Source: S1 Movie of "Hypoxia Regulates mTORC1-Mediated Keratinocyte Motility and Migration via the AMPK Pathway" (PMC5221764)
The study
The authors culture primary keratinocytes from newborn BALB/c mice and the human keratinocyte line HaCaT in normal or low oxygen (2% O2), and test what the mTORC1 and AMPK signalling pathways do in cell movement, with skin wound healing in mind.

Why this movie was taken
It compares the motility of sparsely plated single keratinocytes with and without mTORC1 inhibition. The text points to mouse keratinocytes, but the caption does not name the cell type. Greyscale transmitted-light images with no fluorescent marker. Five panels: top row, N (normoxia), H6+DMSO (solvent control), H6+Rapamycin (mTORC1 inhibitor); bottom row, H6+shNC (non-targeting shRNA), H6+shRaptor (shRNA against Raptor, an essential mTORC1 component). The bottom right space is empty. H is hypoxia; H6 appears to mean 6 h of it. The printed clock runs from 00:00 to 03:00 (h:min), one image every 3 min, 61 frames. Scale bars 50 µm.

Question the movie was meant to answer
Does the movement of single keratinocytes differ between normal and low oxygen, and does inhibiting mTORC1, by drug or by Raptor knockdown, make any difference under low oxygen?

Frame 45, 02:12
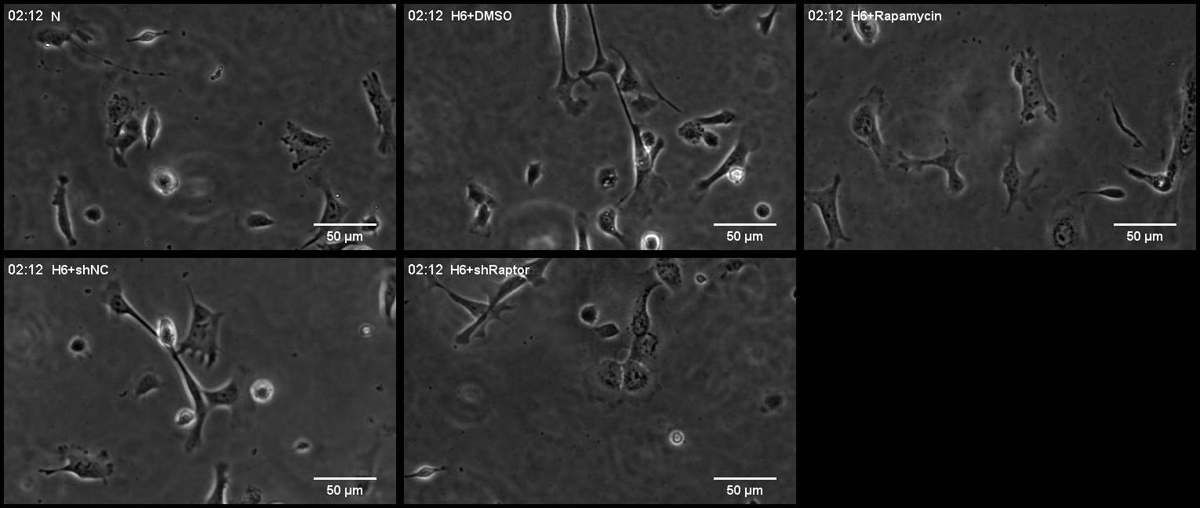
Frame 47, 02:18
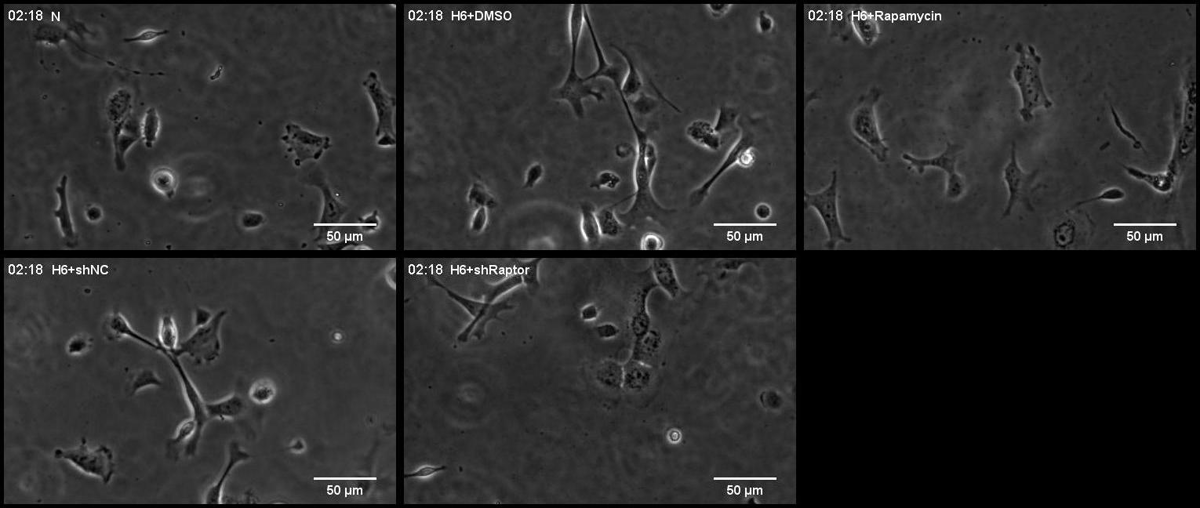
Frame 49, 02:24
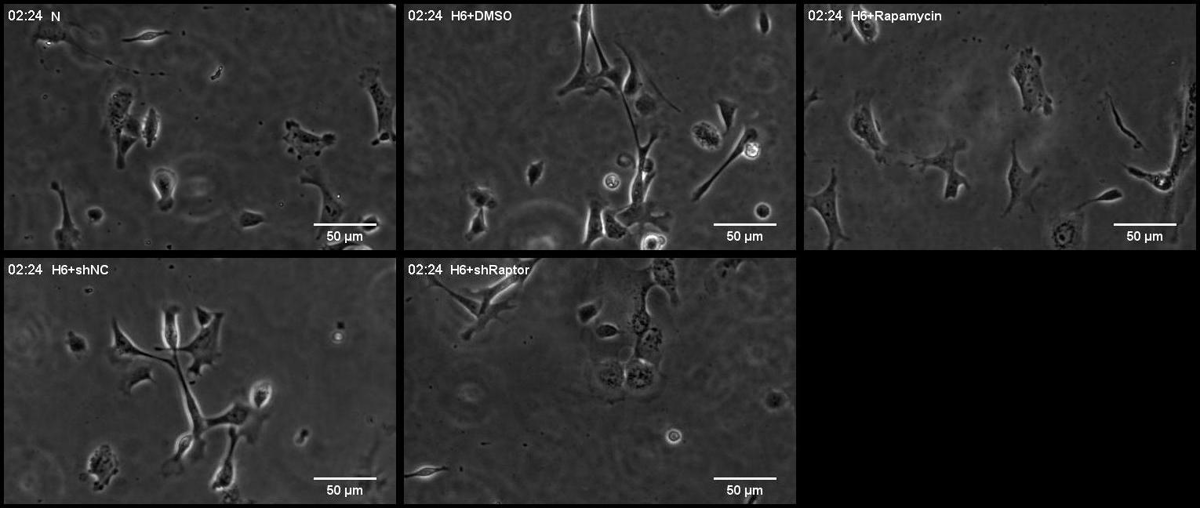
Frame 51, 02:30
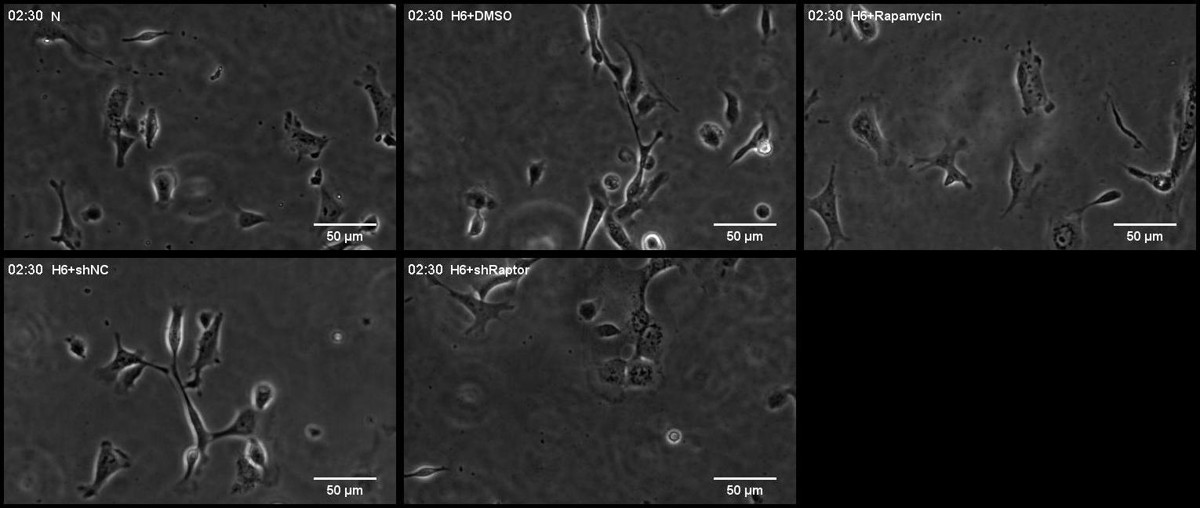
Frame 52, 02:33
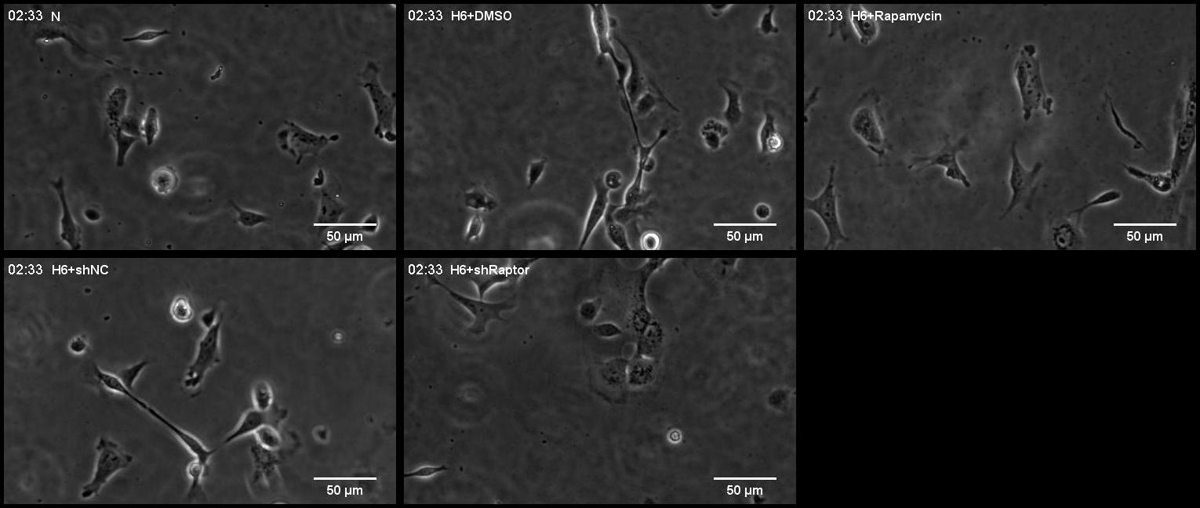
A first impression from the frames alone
The abandoned tail tip may be a severed cell fragment that moves on its own. Seen: the knob slips after its cell until about 02:03-02:12, when the joining fibre becomes almost invisible. Afterwards the knob persists as a separate dark body under about 10 µm across, turns briefly angular (02:18), and reverses direction, shifting very roughly 20 µm away from its former pulling direction by 02:33 while the parent cell moves elsewhere. It is not evident at 02:48. Established: fragments without a nucleus from fish keratocytes can crawl. Inference: the tip could have been pinched off as a small cytoplast with its own actin machinery. Elastic recoil, pull through an invisible fibre, or fluid drift could also explain the reversal.

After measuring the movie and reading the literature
A skin cell's severed tail tip keeps moving
In one of one case, a mouse skin cell stretched its trailing end into a long thread with a small blob at the tip; about when the thread disappeared the blob turned back and shifted some 20 micrometres, resembling recently described motile cell fragments, though whether it moved by itself was not shown.

What cannot be shown comes first. This is one event in one cell, without nuclear, membrane or actin label and with 3-min frames. That the body lacks a nucleus, is fully cut off and drives itself is inference.

In the hypoxic shNC control, a two-ended keratinocyte leaves downward and its fan-shaped upper arm thins into a thread with a knob at the tip. From 01:36 to 02:15 the knob slips 61 µm after the cell.

The first reader's observation holds, with three corrections. The thread lasts to 02:18: knob-to-cell darkness exceeds clean parallel lines in 10 of 10 frames f38-47, though a blind test misses it at f43-46. The parent does not simply leave; it re-enters, still joined. The knob is still distinct at 02:51 and then lies against a cell.

From 02:21 no thread is seen, and no line to the parent is found at f48-51. In the same gap the knob reverses: 21 µm net in 15 min, with 5 of 5 steps away from the parent's tip. It then turns and runs 27 µm downward in 9 min. Its core changes shape. Fixed marks barely move and the steps are not shared with the adjacent round cell.

Recoil should give one decaying jump, so it fits the first step better than the following 15 min. Three results cut against self-motion. The early steps are partly toward the nearest cell mass. At 02:39-02:42 a line joins the body to a neighbour, and the downward run follows toward that cell. And 3 of 7 other small bodies also shift 16-23 µm in 15 min, part of it tracker error. I put self-driven motion at 0.4 early and 0.2 late, and a severed fragment at 0.7.

The paper tracks nuclei and shows whole-cell tracks, speeds and wound closure; its supplements show staining, a blot and methods. The event is not there. S2 has one lookalike that was already separate, so 0 clear repeats in 1 movie.

The kind is known. Blebbisomes form when one retraction leaves an attached portion on a membrane nanotube that is then severed; they average 10 µm and move independently, in mouse and human, normal and cancer cells. Moving fish keratocyte fragments are older. What remains new is one probable spontaneous example in a mouse keratinocyte. A nuclear and membrane label with faster frames would decide it.

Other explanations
1. Elastic recoil as the thread parts. For: same 3-min gap as reversal. Against: steps of 4-7 µm go on for 15 min with turns instead of one decaying jump. 0.15 for the whole early phase; plausible for its first step.
2. Pull or push by neighbouring cells, or a thread below resolution. For: at f54-55 a line points from the body to the nearest cell and it then moves toward it, ending against a cell; the early steps are partly toward the nearest mass. Against: f50-51 steps go away from it, and no line to the parent is found at f48-51. About 0.3 early, 0.65 late.
3. Fluid or a loosely attached body nudged. For: free specks pass, about one per frame; 3 of 7 other small bodies shift 16-23 µm. Against: fixed marks still, body in focus, no shared step with the round cell. About 0.15.
4. Small nucleated cell. For: similar dark bodies exist in these cultures. Against: origin in a cell's arm. About 0.1.
5. Migrasome. Against: single and far above the 0.5-3 µm given in PMC11906356.

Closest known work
PMC11906356 (opened at searched passages), blebbisomes, 2025: nearest. Same - one retraction, an attached portion, a nanotube that is severed, a single body of about 10 µm, independent movement, human and mouse, normal and cancer cells. Differs - defined by continuous blebbing, organelles and no definable nucleus, none testable here; no keratinocyte case appeared in the passages read.
PMC12540046 (opened): commentary on the same finding.
PMC5206284 (opened): fish keratocyte lamellar fragments made with staurosporine, some moving. Differs - fish, drug-made, steady crescent shape.
PMC10718147 and PMC11473597 (not opened; abstracts): migrasomes on retraction fibres, smaller.
PMC4552846 (not opened; abstract): anucleate pieces cut by needle bleb.
Left as new: only a probable spontaneous example in one mouse keratinocyte, from a fan-shaped cell end.

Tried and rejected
First angular search for the thread: not discriminating after f43. Directed line test: positive f38-47, contaminated f48-50. Blind near-body line test: agrees at f36-42 and f47, fails f43-46, finds no line to the parent f48-51 but some strong short lines from the body's own shape, and a line to a neighbour at f54-55. Automatic segmentation lost the knob in several frames, so positions were seeded by eye and refined. Debris-clump control: track contaminated at both ends, not relied on. Stage drift rejected. The rod-like streak at f54 is in that frame only; identity unknown.

